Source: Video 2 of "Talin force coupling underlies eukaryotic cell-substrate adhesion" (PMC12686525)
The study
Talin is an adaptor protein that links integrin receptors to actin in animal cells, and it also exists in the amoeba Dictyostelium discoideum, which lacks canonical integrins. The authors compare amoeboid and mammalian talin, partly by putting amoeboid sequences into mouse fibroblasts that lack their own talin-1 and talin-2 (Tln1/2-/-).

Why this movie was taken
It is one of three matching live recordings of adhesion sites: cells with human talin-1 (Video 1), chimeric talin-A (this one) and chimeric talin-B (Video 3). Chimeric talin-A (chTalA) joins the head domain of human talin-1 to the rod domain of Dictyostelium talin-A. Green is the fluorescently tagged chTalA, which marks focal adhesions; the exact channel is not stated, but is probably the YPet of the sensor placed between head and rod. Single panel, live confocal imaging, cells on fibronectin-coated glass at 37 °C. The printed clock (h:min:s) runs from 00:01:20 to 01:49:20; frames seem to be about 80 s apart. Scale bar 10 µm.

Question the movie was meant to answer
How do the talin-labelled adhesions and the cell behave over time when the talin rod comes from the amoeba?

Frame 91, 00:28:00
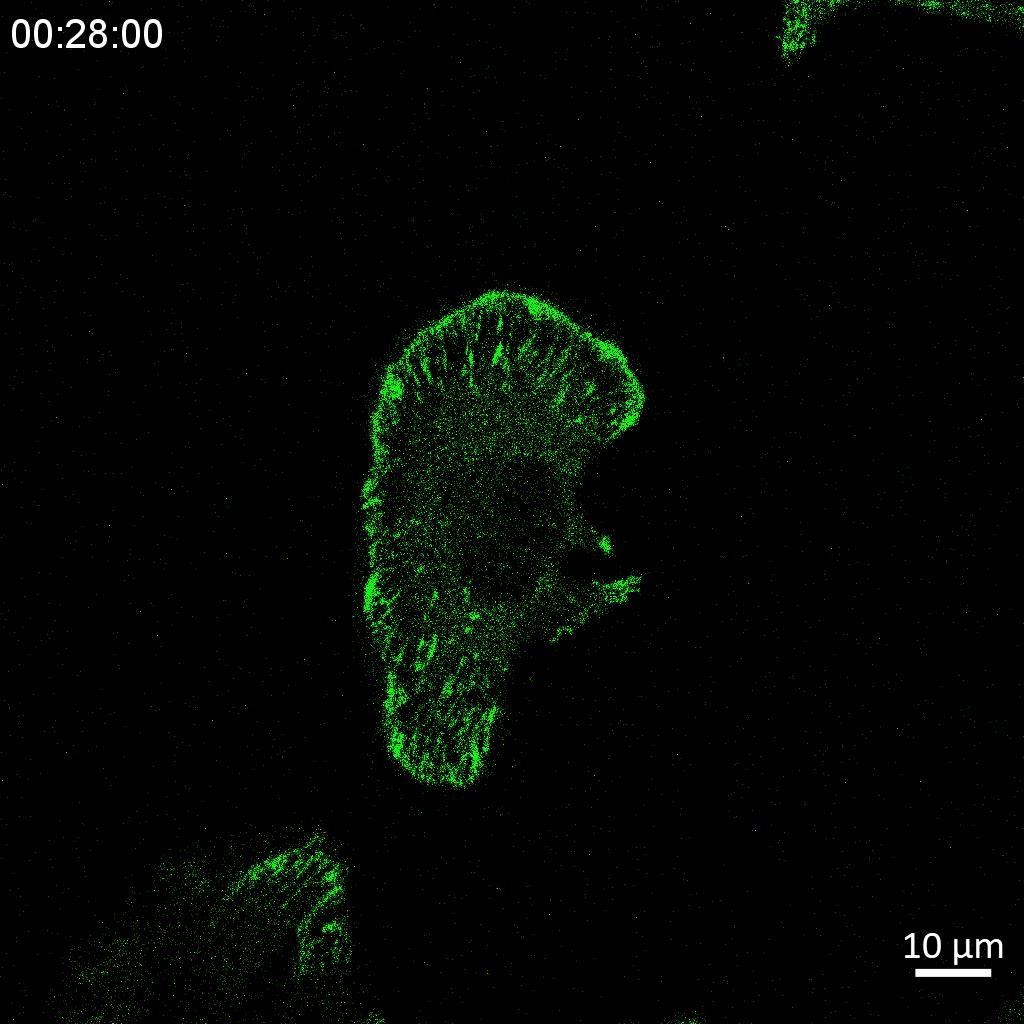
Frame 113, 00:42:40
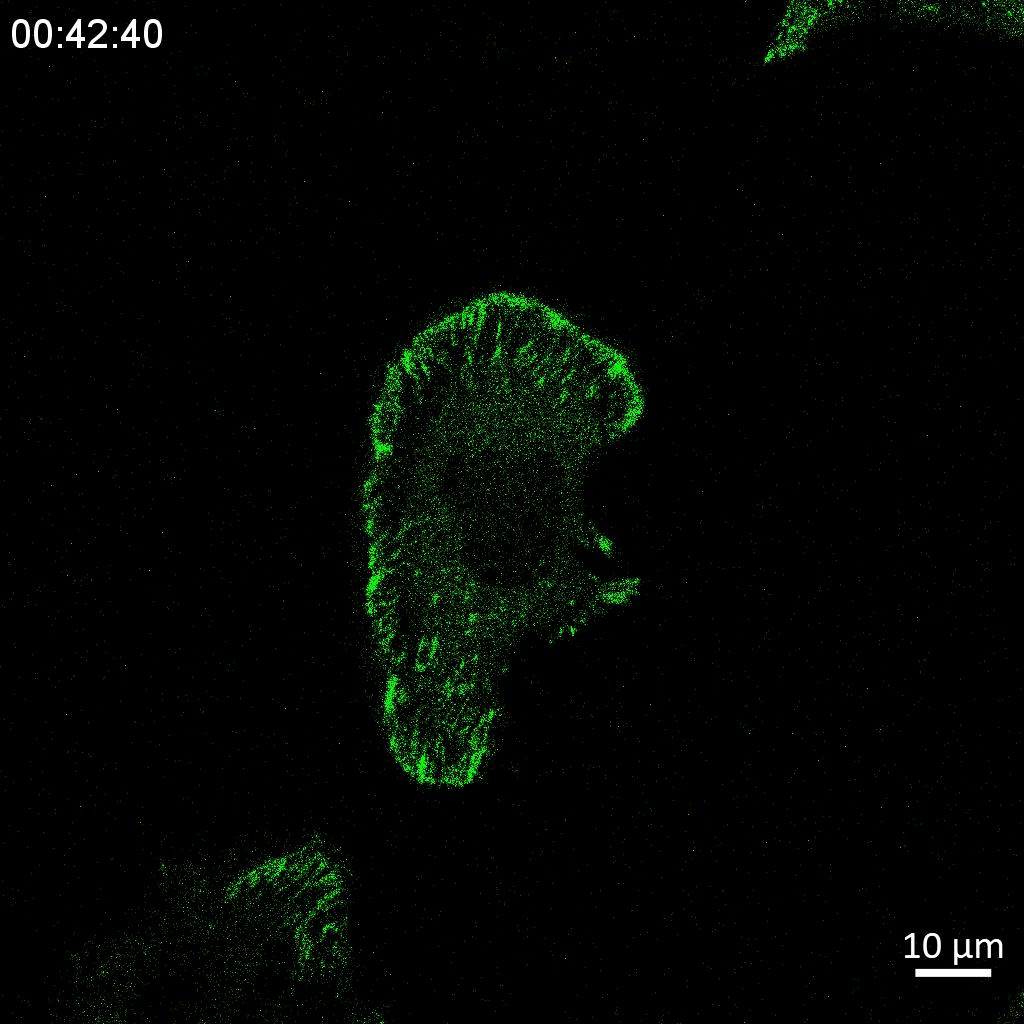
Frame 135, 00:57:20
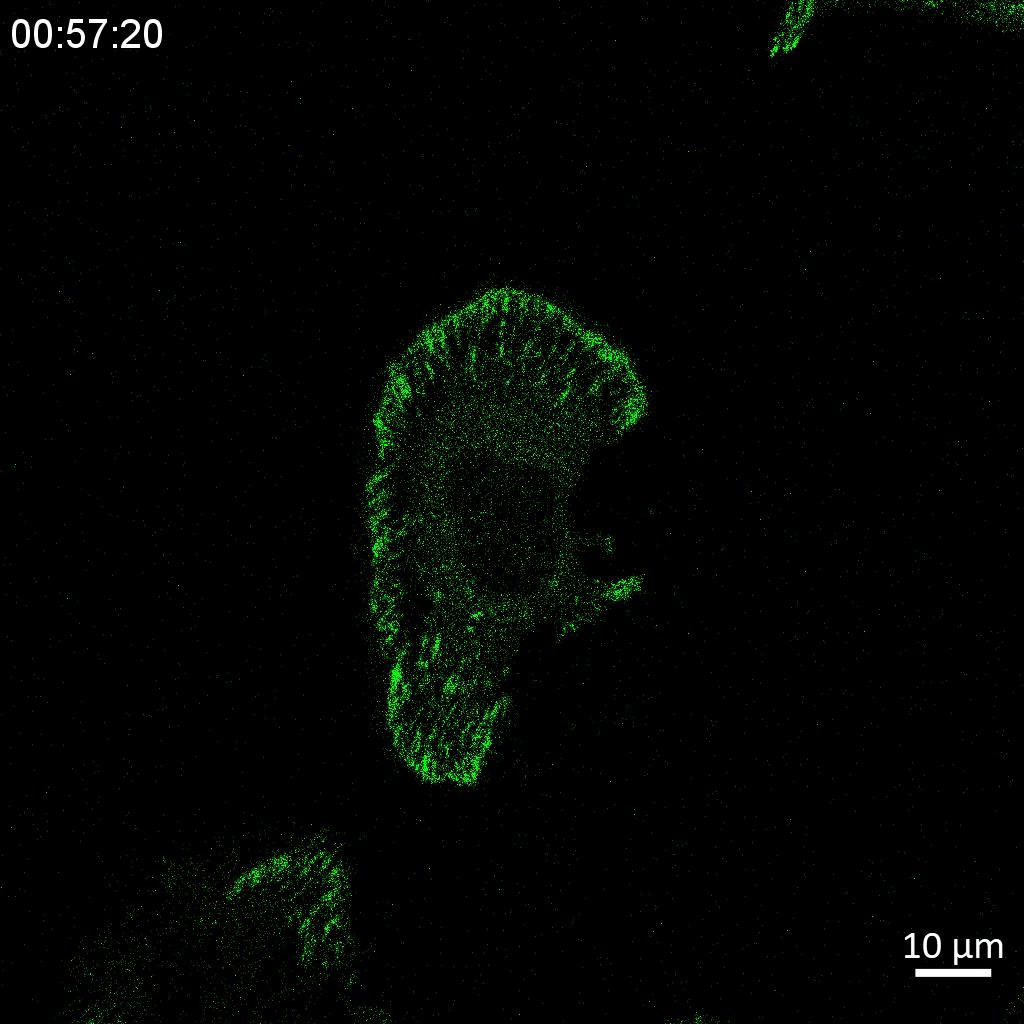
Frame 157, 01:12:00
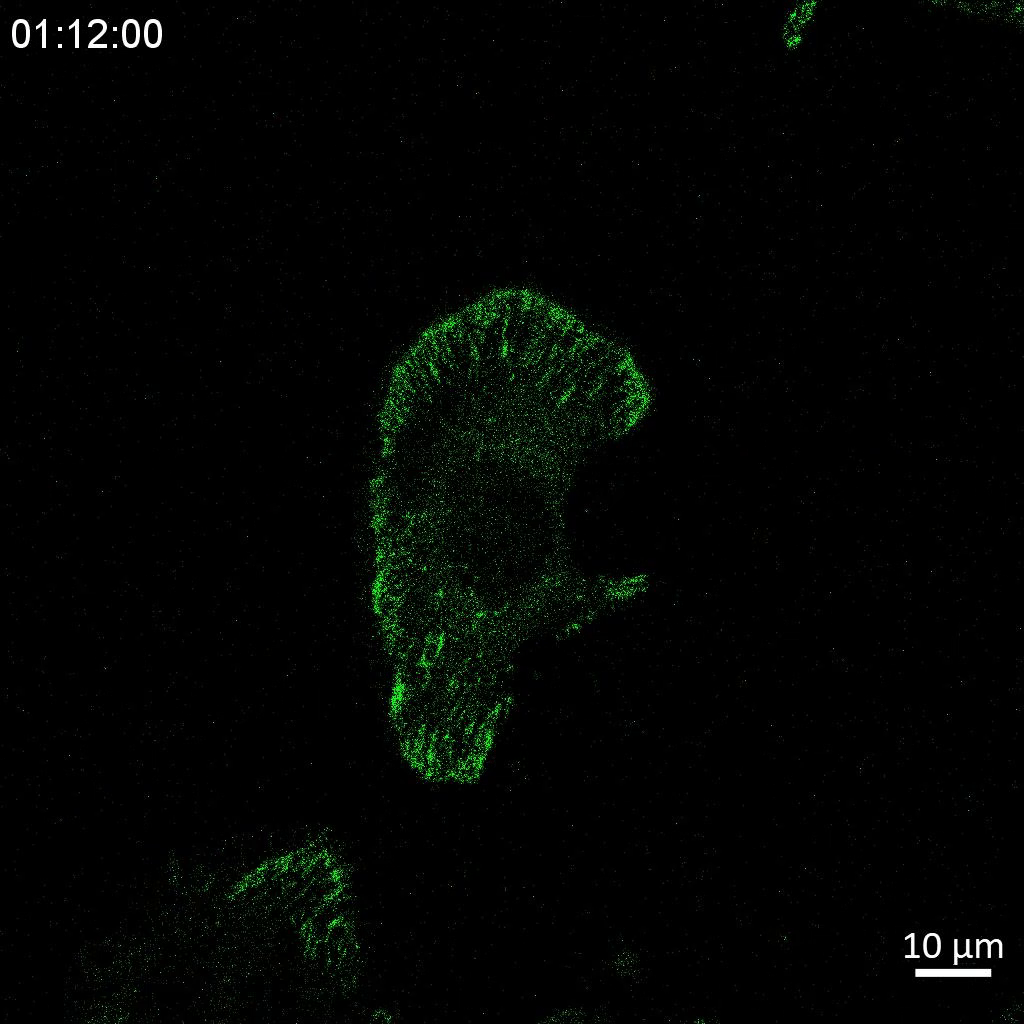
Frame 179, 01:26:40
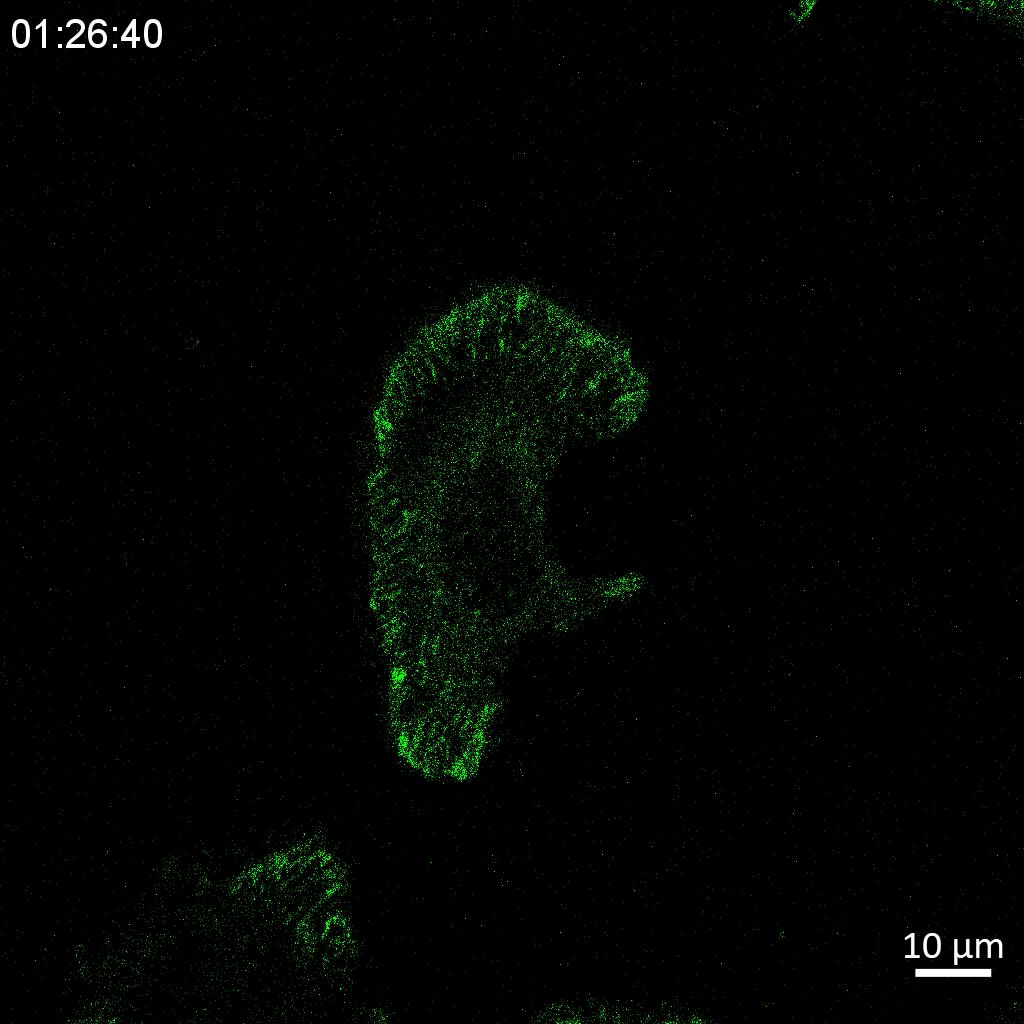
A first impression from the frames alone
Two neighbouring chTalA anchors have opposite fates: one weakens, is torn from the cell and dissolves outside it, while the other holds its position to the end. Seen: the small site is compact to about 48 min, fades from about 49 min, and the cell spike behind it thins only afterwards. The neck breaks at about 59-60 min. A speckled remnant stays outside the cell near the old position and is gone by about 01:08. The adjacent corner keeps its tip at nearly the same place for the whole movie. Inference: the amoeboid rod does not set a single release programme, so local load, geometry or actin attachment probably decides which anchor fails. Because fading comes before visible retraction, molecular loss may weaken the site before contraction breaks it. A stranded remnant suggests that the membrane or a link on the cell side failed before all the adhesion material left the matrix. Established: migrating fibroblasts can leave integrin-containing material behind on retraction, so the remnant is not new by itself. The order and the contrast between neighbours are the interesting part.

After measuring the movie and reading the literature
One talin anchor dissolves, its neighbour holds
In one mouse fibroblast carrying a half-amoeba talin, one small anchor lost about half its talin over some seven minutes before the cell edge pulled away from it, while a larger anchor 7 micrometres away stayed in place for the whole 108-minute recording.

What cannot be tested comes first: this movie shows talin only, so it cannot say whether talin loss caused the edge to retract, or whether membrane, integrin or actin failed first. The evidence is one event in one cell.

The cell is a fibroblast whose talin joins a human head to an amoeboid rod. On its hollow flank a spike ends in a compact talin site; a larger adhesion holds the pointed corner about 7 µm away. The pixels support the reader. Site brightness is flat until 48.0 min (about 60 grey levels), then falls to 25 by 54.7 min, 13 by 60 min and zero by 68 min. The corner, corrected for whole-cell fading, keeps its level, and its tip wanders only 0.3 µm. A small field-wide dip at 49.3 min exaggerates the first step but cannot explain a loss that spares the neighbour.

Fading starts first: ten per cent loss comes at 48.8 min (46.0-51.7) at the site and 55.5 min (52.2-57.3) in the neck, but half-loss times overlap. A second measure gives a clearer 9-minute lead, so the size of the lag depends on how the edge is defined. A clear gap opens at 61-64 min, with about 18 % of signal left. 'Torn' therefore overstates it. The site did not slide.

None of this is special to the amoeboid rod. Applied to the two comparison movies, the same automatic test found talin loss beginning at least 2 min before edge withdrawal at 148 of 343 talin-1 positions and 57 of 104 chTalB positions; these are not independent, and the talin-1 median lag is zero. Both also hold stranded talin outside the cell. In the chTalA movie no second event was found. Other adhesions in this cell show steep drops too, and 14 % of 84 had largely gone at 60 min against 39 % of 170 in the talin-1 cell.

The best explanation is ordinary local disassembly, then retraction. Pulling first, or local membrane lifting, is not excluded.

The source paper uses this cell in Fig. 2c as an example of adhesions that 'remained static'. Its kymograph crosses the lower tail, and in the text, figures and supplements I read the flank site is not discussed. The event qualifies 'static' for one adhesion. Nearest opened work describes KANK-driven disassembly with sliding and differing fates of small adhesions beside a moving edge. What remains new is only this instance, so interest is low.

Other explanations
1. Load rises first and pulls the site off (about 12 %). For: large body retraction from 55 min, half-loss times overlap. Against: no sliding, neck widening at onset. Traction not measured.
2. Membrane at the site lifts out of the optical section (about 8 %). For: single plane, no membrane marker, small global dip at 49.3 min. Against: corner 7 µm away did not dim, site stayed compact, remnant still in the imaging plane at 60-65 min. Not excluded.
3. Bleaching, saturation or display artefact (about 2 %). Against: whole-cell signal fell about 15 % from 48 to 60 min, the site about 79 %; no saturation.
4. Special behaviour of the amoeboid rod (about 3 %). Against: early loss also occurs in talin-1 (148 of 343) and chTalB (57 of 104) positions, and both fields hold stranded talin. The talin-1 beads last to the end of that movie (two boxes, 21 and 27 at 57 min, 11 and 15 at 2 h 29 min). Only the quicker clearance of this remnant differs, in one example that is dimmer and different in shape.

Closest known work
Nearest opened: PMC12686525 (source, same cell): general FA stability in chimeras; does not describe this loss.
PMC11217342 (opened in passages): activated KANK1-talin linkage gives a traction burst, sliding, then dissolution of single adhesions. Same: single-adhesion dismantling. Differs: here no sliding was seen, in a construct the source paper reports does not recruit KANK1; KANK was not imaged in this cell.
PMC4167701 (opened in passages): small filopodial beta3-integrin adhesions in rat fibroblasts mature or disassemble depending on the local lamellipodium. Same: different fates within one cell. Differs: spreading cells, inside the lamellum, not a retracting flank.
PMC5674152, PMC8921176, PMC2684528 (abstract openings only): migrasomes and retraction fibres left behind; adhesion disassembly and trailing-edge retraction.
Older fibroblast work on integrin left on the glass is recalled, not found by search and not used as a test.
Left as new: only this instance, one adhesion built with a TalA rod seen to dissolve in place.

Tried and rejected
Duplicates or splices: even frames are copies, no splice found. Focus, saturation, bleaching: insufficient. A row-by-row edge tracker was too noisy in dim cytoplasm; fixed boxes agreeing at two thresholds replaced it. Uniqueness within the cell: not an outlier. chTalA-specificity of early fading: rejected, since the same order occurs in both other movies. A second chTalA event: sought automatically, none found among 188 candidate positions. chTalB survival (33 % lost at 30 min) goes against the paper's 'static' reading if taken at face value, but its region includes neighbours, debris and sliding adhesions, so it was not used as biology.

